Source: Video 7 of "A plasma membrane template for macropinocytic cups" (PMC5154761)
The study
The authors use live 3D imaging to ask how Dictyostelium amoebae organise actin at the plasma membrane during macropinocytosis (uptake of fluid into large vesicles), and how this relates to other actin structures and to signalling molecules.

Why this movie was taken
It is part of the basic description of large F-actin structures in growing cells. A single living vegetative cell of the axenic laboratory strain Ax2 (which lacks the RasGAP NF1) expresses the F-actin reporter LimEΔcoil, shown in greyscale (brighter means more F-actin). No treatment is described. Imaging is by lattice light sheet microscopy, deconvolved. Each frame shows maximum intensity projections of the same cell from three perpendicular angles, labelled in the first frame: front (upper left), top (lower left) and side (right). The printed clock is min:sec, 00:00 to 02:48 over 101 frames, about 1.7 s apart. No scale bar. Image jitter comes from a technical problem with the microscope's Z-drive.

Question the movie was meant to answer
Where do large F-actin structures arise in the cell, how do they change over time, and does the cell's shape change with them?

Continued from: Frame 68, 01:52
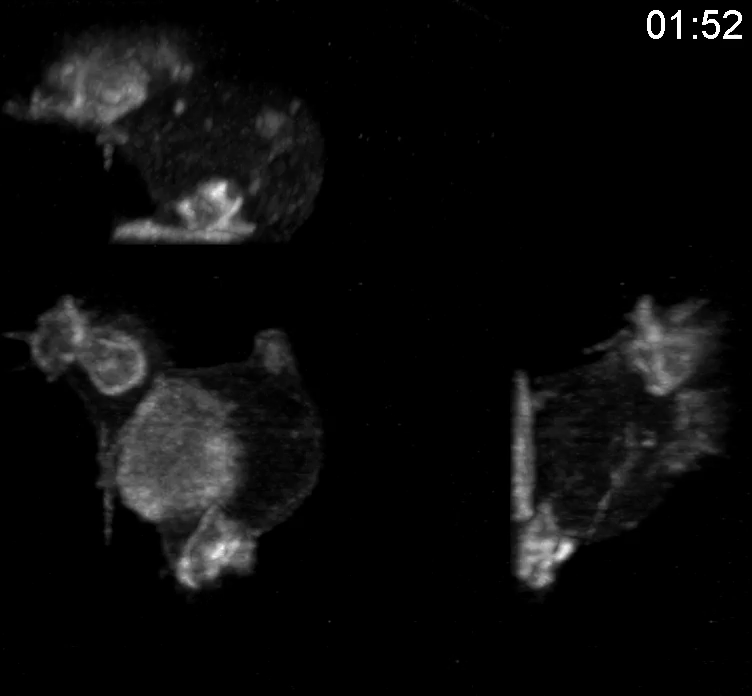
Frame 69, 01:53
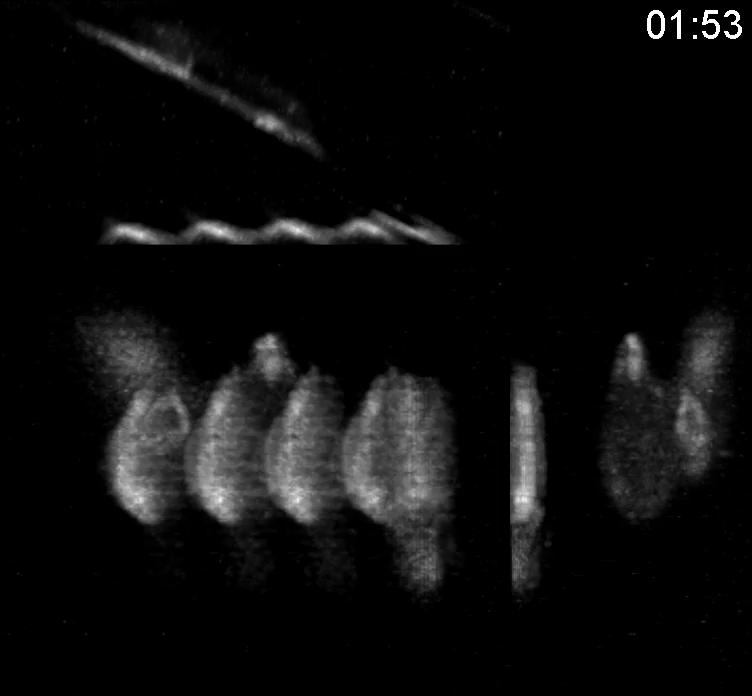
The cell's activity again cannot be followed across this step, because the Z-drive has recorded a few planes repeatedly: the four crescents are pieces of the same basal disc, and the lower-body cup and spiky-end rings were missed or smeared rather than lost.

The one oblique slice that survives still tells us something. It shows a small, closed F-actin outline around a dimmer centre on the body face opposite the disc, where the side view had shown only a patchy actin band. That band therefore probably includes a hollow structure, either a cup cut across or a coated vesicle, that overlapping signal had hidden. A single section cannot show whether it is sealed, or whether it is new.

The same slice crosses an actin-poor body interior and a distinctly actin-rich knob on the narrow arm. The knob thus keeps a local filament store, although its apparent brightening cannot be trusted with so few planes.

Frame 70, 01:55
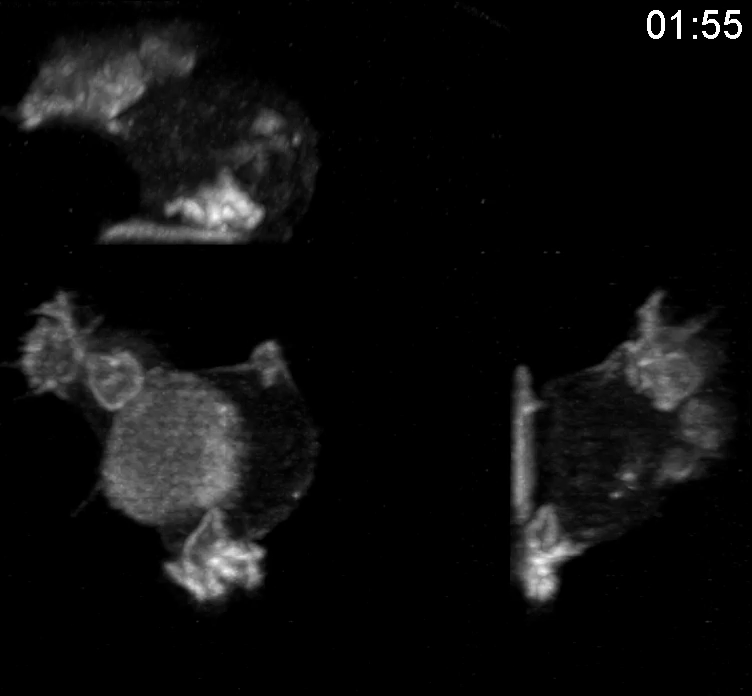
The cell is still building its lower-body feeding site, which now has two distinct parts. Outside, F-actin forms a crown of tightly buckled ruffles, still the brightest structure in the cell. Inside, a thinner, smooth-walled pocket tapers toward the basal disc and shows as a small loop in the side view. This is probably a deep cup whose rim keeps assembling actin more vigorously than its base, though an overlapping surface fold could look similar. Nothing has separated from it, so uptake is not shown.

A rounded, dim patch lies opposite the disc at about the height of the closed outline seen at 01:53, supporting a real structure there; sealing remains unresolved.

At the formerly spiky end, the compact ring keeps its inner ridges and its outer neighbour bristles with spikes, so both outlast the scan faults. The narrow arm's knob is a small actin cap at the peak of a thin, tented cortex, probably under tension as the arm withdraws.

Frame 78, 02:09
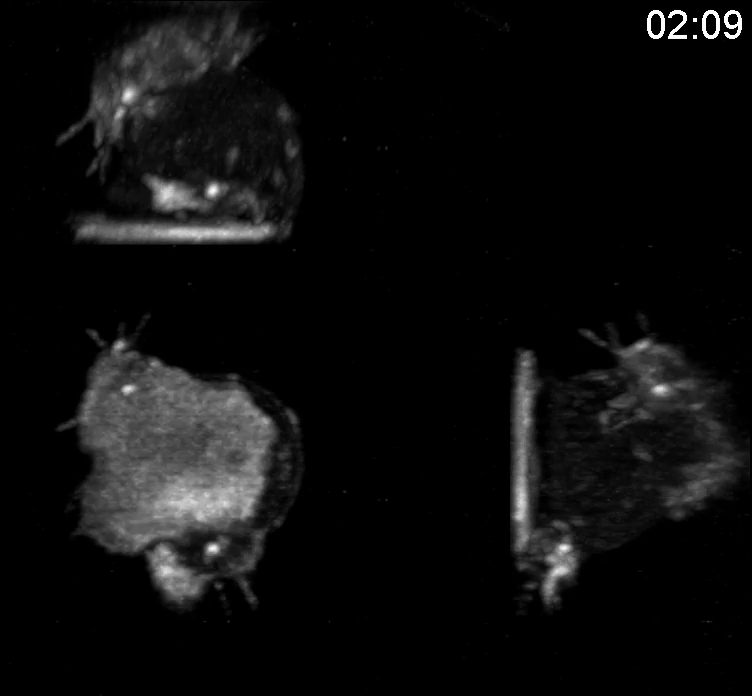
The cell is widening its basal actin sheet while taking apart its two strongest cups. The disc grows steadily from a round patch into an irregular sheet under most of the body, brightest along the edge nearest the lower cup. Its filled actin layer contrasts with the actin-poor interior, so a spreading foot or basal actin wave is likelier than cytoplasm cut by the volume edge.

At the lower-body cup, the crown unravels into folds and spikes from about 02:00, then the inner pocket fades. By 02:07 a thin F-actin outline surrounds a dim, rounded compartment, leaving one dense patch and a few spikes. This could be a macropinosome losing its coat or a collapsing cup.

At the formerly spiky end, the compact ring is lost in all views between 01:57 and 02:00, consistent with rapid uncoating, though sealing was never seen. Its spiked neighbour retracts against the body by 02:07, and the narrow arm's knob is resorbed, so the cell becomes more compact. The new bright foci at both former feeding sites are probably endocytic bursts or actin remnants.

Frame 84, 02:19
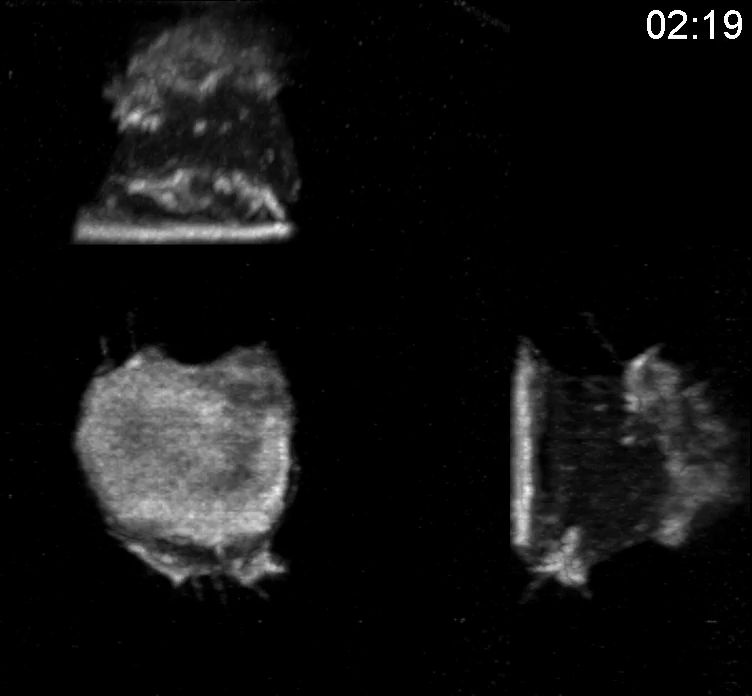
The cell extends its basal actin sheet to its margin while restarting feeding at the lower site. The disc fills its notched side and spreads into the thinly coated cortex on the opposite side. Its brightest band shifts from the edge beside the lower cup to the advancing margin by 02:14, and a dimmer zone develops behind it. This favours a travelling basal actin wave over a passively flattened foot, although the signal still coincides with the volume edge.

At the lower site, the dense patch thins and opens into folds, while one bright focus grows into a small loop by 02:12 before dispersing. My "burst or remnant" reading of that focus was therefore wrong; it was probably a brief ruffle. By 02:19 ruffles form a wide crescent, with short spikes, around a dim gap, probably a new open cup.

Away from the disc, the upper ruffles lose most of their spikes and spread into a lumpy cap across the cell. The bulging flank straightens, leaving an actin-poor middle with scattered puncta.

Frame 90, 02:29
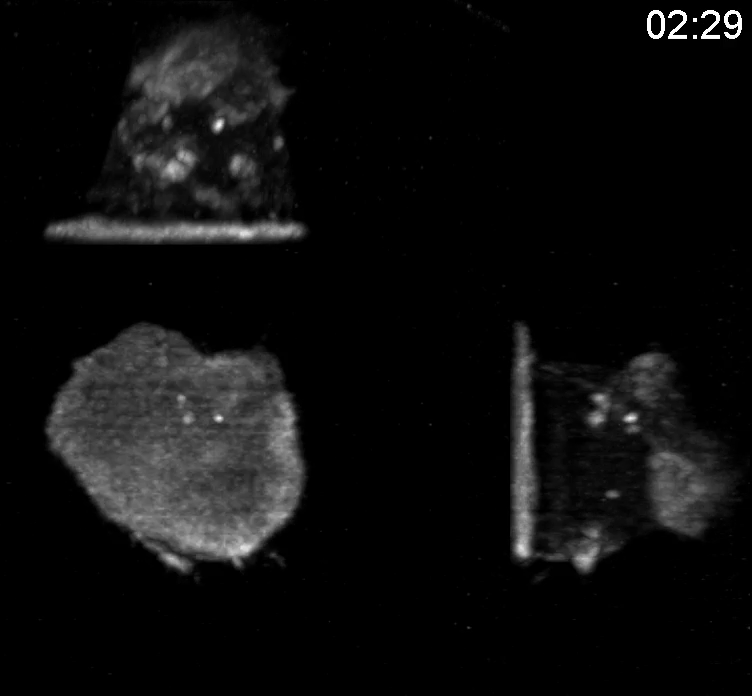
The cell keeps spreading its basal actin sheet while losing the lower feeding site. The sheet advances most on the side away from its brightest band, and its centre dims more than the remaining bright margin. Filament density therefore does not mark where spreading is fastest, so my link between the bright band and the advancing margin was too simple; a wave is still possible, but adhesion and spreading of the foot may also contribute.

At the lower site, the crescent flattens against the body and is mostly gone by 02:29. The new cup probably collapsed, as no sealed vesicle appears.

On the upper body, a small F-actin ring is clear by 02:26. It fades as bright paired puncta appear at its inner side by 02:27, lying within the cell outline in all three views. A macropinosome shedding its coat in pieces is plausible, though fresh actin bursts on internal vesicles would look similar. Nearby, the cap gathers into a rounded, actin-rich lobe, probably a renewed ruffle or cup.

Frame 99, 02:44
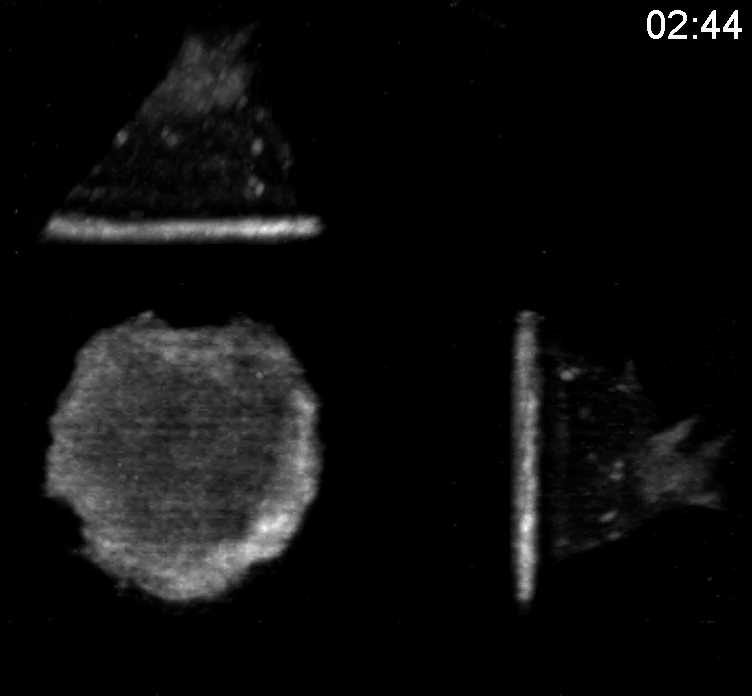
The cell is putting its F-actin into the margin of its basal sheet while most upper feeding sites lapse. The sheet rounds out and advances most beyond the former lower feeding site, whose last ruffles are gone by about 02:39. Its margin brightens, especially in an arc on that side, while its centre dims further. Here dense actin and advance largely coincide, so the link I withdrew at 02:29 regains some support; a travelling basal wave and adhesive spreading both remain possible.

At the base of the upper lobe, a thin F-actin ring appears at 02:31, is clearest by 02:34 and fades in place by 02:44. It is probably a cup base or a macropinosome losing its coat, but sealing is not shown. The lobe ends as a dimmer tuft of spikes, and the neighbouring upper ruffles and paired internal foci fade. The actin-poor body now tapers straight from foot to tuft, probably because its cortex is stretched between them, so overall shape is following the basal sheet.

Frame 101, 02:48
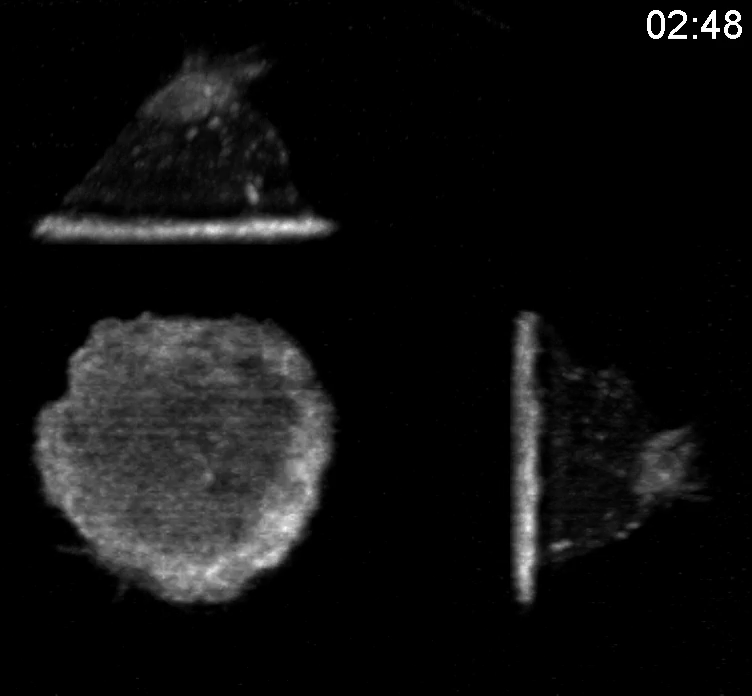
The cell ends the movie flattening onto its basal actin sheet. The sheet widens on both flanks and fills the notch between them, while its edge beyond the former lower feeding site barely moves. Its densest F-actin arc dims and evens out into a band around much of the margin. On the widening flank beside the arc, the band moves outward with the edge and leaves a dim centre, which still fits either a basal wave or adhesive spreading.

Meanwhile the upper tuft drops toward the foot and its spikes shorten. One body flank bulges, so simple stretching between foot and tuft no longer explains cell shape well; spreading probably draws the cell down as the tuft retracts. F-actin in the tuft gathers into a small ring in the side view, so feeding there had not fully lapsed: it is probably a small cup or coated vesicle, with sealing unresolved.

Over the movie, large actin structures arose at several surface sites, turned over within seconds to tens of seconds, and reshaped the cell mainly locally until the basal sheet spread.

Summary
Dictyostelium drinks by raising actin-rich ruffles around membrane patches to form macropinocytic cups. LimEΔcoil reports the F-actin in this growing Ax2 cell. From 00:00 the cell kept up several sites at once: ruffles and spikes on one arm, a flank ruffle and a cap on a narrower arm. Filaments turned over within seconds to tens of seconds. The flank ruffle became a bowl by 00:45, then probably collapsed by 01:06, and the flank withdrew. On the narrow arm, a small ring separated from a cup's base at about 01:26 and faded by 01:35; this is the best candidate for uptake, though no membrane marker confirms sealing. Meanwhile a small tuft on the lower face, growing by 01:08, became a ring, then spreading patches (01:30–01:38) and a filled basal disc (01:48). Z-drive faults obscure several moments, especially 01:40–01:57. A lower-body cup beside the disc was strong from 01:48 to 01:55, then came apart. The disc spread into a broad sheet with a dense margin (02:48), while most upper sites lapsed, leaving a small tuft with a ring.

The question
The movie answers this partly. Large F-actin structures arose at several separate surface sites: arm tips, flank, lower body and substrate-facing side, while the cortex between them stayed thinly coated (00:00, 00:52, 01:55). Cups grew, split, and then faded or collapsed; the basal sheet instead grew almost continuously from a single small tuft for about 100 s. Shape did change with them, first locally: the flank extended with its ruffle and retracted after actin loss (00:52–01:11). Later the bottom flattened as basal actin spread, and the whole cell became a cone over its sheet (02:48). Whether actin drives these shape changes is not shown. Without membrane or signalling markers, cups, sealed vesicles and collapsing folds often cannot be separated, and volume edges and scan faults hide some origins.

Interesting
1. The basal sheet began as a small tuft and ring beside a cup cluster (01:06–01:25), then about doubled in width from 01:55 to 02:48 while most upper sites lapsed. It may be a cup-like domain that flattened on the substrate; other work treats planar basal waves as frustrated macropinosomes (PMC7614961). Cups and basal waves might also compete for actin or signals. I am confident of the growth, but one cell cannot show competition. Test: image many cells with PIP3 and Arp2/3 reporters, with and without substrate contact.

2. The narrow-arm cap split by 00:30; one part faded by 00:51 while its sister survived. Fate may depend on local signalling. The split is clear, the cause a guess. Test: co-image active Ras, PIP3 and F-actin, and ask whether signal loss precedes actin loss.

3. An internal actin cluster appeared at 01:38 and broke into spots by 01:48, and a ring faded as paired puncta appeared (02:26–02:27). Coats may be shed in pieces, or new actin may assemble on vesicles. Confidence is low. Test: add a membrane marker and fluid dextran, with WASH or coronin reporters.

